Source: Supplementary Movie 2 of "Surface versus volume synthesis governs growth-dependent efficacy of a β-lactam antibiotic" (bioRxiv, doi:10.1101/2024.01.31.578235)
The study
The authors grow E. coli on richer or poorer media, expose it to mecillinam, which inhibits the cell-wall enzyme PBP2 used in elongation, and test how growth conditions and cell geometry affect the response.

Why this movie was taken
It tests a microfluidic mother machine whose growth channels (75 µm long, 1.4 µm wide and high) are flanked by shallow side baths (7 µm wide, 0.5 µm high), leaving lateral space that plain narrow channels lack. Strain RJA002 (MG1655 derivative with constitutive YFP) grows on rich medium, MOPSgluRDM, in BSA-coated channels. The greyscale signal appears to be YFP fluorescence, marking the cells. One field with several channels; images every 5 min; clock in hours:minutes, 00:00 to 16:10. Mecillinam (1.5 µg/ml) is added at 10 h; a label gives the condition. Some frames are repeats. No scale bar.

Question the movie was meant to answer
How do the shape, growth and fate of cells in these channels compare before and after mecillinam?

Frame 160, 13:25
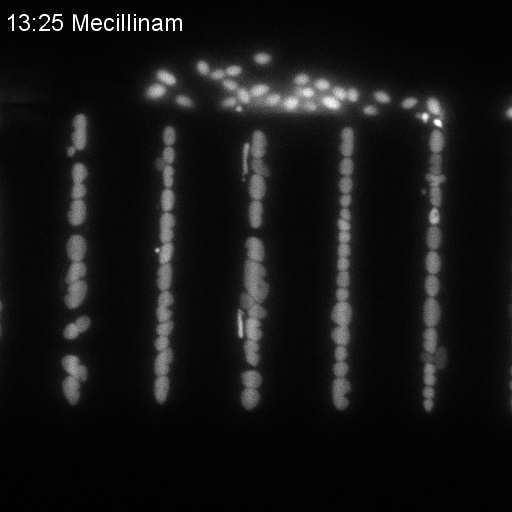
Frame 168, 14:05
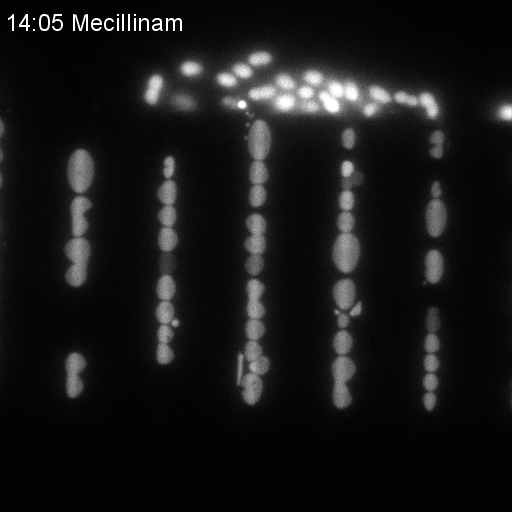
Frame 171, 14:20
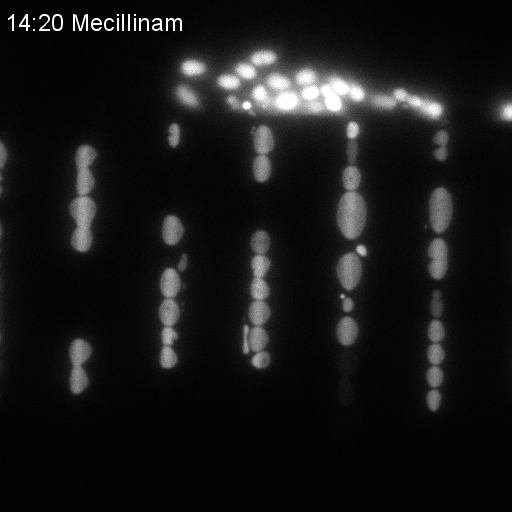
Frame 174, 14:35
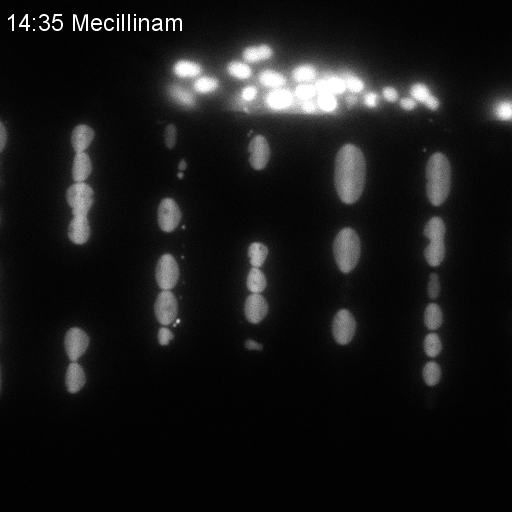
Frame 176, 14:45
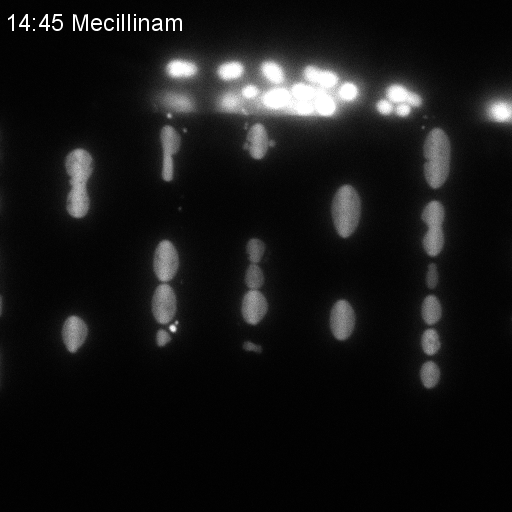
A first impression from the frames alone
Neighbouring cells fail together. Seen: losses are often not scattered singly. Adjacent cells dim or vanish within the same 5-10 minutes while other neighbours stay intact. Inference, three options: incompletely separated sisters share cytoplasm and drain together; sisters inherit the same wall state and fail at similar times; or one lysis unloads or jolts its neighbour and triggers the next. The third-file pair dims together and later diverges, so shared cytoplasm alone does not explain every case. Mechanical or lineage-based clustering would change how single-cell survival statistics should be treated, because deaths would not be independent.

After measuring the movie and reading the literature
Cells that die together are mostly undivided sisters
Under mecillinam some touching bacterial lobes lose fluorescence within the same five minutes; in four pairs that could be measured and followed back, the two halves came from one recently furrowed cell and kept matching fractions of their signal, so this looks more like one cell leaking than death spreading, though no test of a shared interior could be made.

The decisive test, whether the two lobes share cytoplasm, cannot be run on these files. What follows is a reading of brightness and shape.

After mecillinam, cells in the side-bath channels swell and lose YFP. The first reader saw neighbours failing together and asked whether deaths spread, are inherited, or are shared.

Paired dimming is real. Four lobe pairs dim in place within one 5-minute step while the touching cells keep their brightness. The first-file case at 13:15-13:20 is not established.

In all four, tracing back by eye leads to one body that had furrowed only recently. The closed-end doublet of the fourth file is plainly one cell with an open waist. In 4 of 4 the lobes keep the same fraction within 0.03, though it runs from 12% to 55% between pairs. Two further co-failing pairs do not support this: one kept 68% and 47%, the other could not be measured reliably. The count is therefore 4 of 6.

The reader argued that the 14:40 pair speaks against shared cytoplasm because its lobes later diverge. Both drop to 54-55%, hold for ten minutes, and only then does the upper one drain while the lower stays constant. An equal leak followed by closure of the neck fits both phases. Yet the neck shows no deepening when they part, so closure is a guess. Two other sister pairs lose one lobe only.

Does clustering remain once furrowed cells count as one? In 17 hand-matched intervals adjacent co-losses exceed shuffled order with lobes as units (12 against 5.7, p = 0.002), and 8 of those 12 lie inside two-lobed units. With units merged it is 4 against 3.6 (p = 0.51). Dropping the topmost units gives the same picture. I chose the intervals and the merging, so this shows where the clustering sits, not its cause. The four co-losses between units, including two fifth-file cells at 13:25-13:30, stay unexplained, and rare triggering is not excluded.

The other movies do not test this. Figure 5, the supplement and the main-text passages report swelling and lysis, not pairing. The nearest opened paper, PMC8372035, treats lysis one cell at a time.

The lesson is modest: counting lobes as cells can make deaths look clustered. The possible extra, division walling off half of a leaking cell, rests on one pair. Bleaching one lobe, or a membrane dye imaged every few seconds, would decide it.

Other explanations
1. Sealed sisters share wall state and fail at similar times (about 15%). For: two of four pairs have necks as deep as contacts between distinct cells. Against: matching fractions in 4 of 4 pairs, and two sister pairs fail apart. Lineages were followed by eye for only these few pairs, so a true sister correlation was not tested.

2. One lysis jolts or unloads its neighbour (about 10% as the main cause). For: 4 of 12 adjacent co-losses join different units, including two adjacent cells in the fifth file at 13:25->13:30 and the unequal third-file pair at 13:30; the third-file closed end loses cells in successive frames 14:15-14:30. Against: 10 of 10 measured touching non-partners held, and between-unit clustering is at chance (4 against 3.6). The sample is small and frames are five minutes apart, so rare triggering is not excluded.

3. Ejection by flow taken for lysis. Applies to losses near the mouth; leaving out the topmost units does not change the shuffle result. It cannot explain dimming in place.

4. Exposure, focus or display change. Rejected: background and neighbours are steady.

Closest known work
Nearest opened: PMC8372035 (passages), single-cell lysis of E. coli under beta-lactams, mainly cephalexin filaments that bulge and swell. Same: mechanical failure and leakage of one cell. Differs: no sister or neighbour comparison in the passages returned.

PMC5607218 (opened, passages): Caulobacter inner membranes stay joined by a small tube late in constriction; E. coli hydrolase mutants close the cytoplasm while still attached. Same: furrowed bodies may be joined or closed inside. Differs: genetics, not drug lysis.

PMC10333910 (opened, passages): lysis probability against filament length under carbenicillin. No sister comparison in the passages returned.

PMC9111525 (opened, passages): mecillinam lysis in tol-pal and PBP1b mutants. No paired death in the passages returned.

Left as new: only the measured equal-fraction loss in four lobe pairs under mecillinam, and one pair whose halves later part. Photobleaching work on the order of cytoplasmic closure is recalled, not opened (search limit).

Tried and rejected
Automatic segmentation: lobe counts jumped between frames, so intervals were matched by eye. In-place dimming detector: first version timed out; the simpler one gave 39 hits before drug and was discarded. Neck depth as proof of continuity: rejected, joined and separate contacts overlap. First-file tilted pair: fractions not resolved. First-file 13:15-13:20: ambiguous, left out of the shuffle. Not run: full lineages from 10:00, photobleaching, faster imaging.

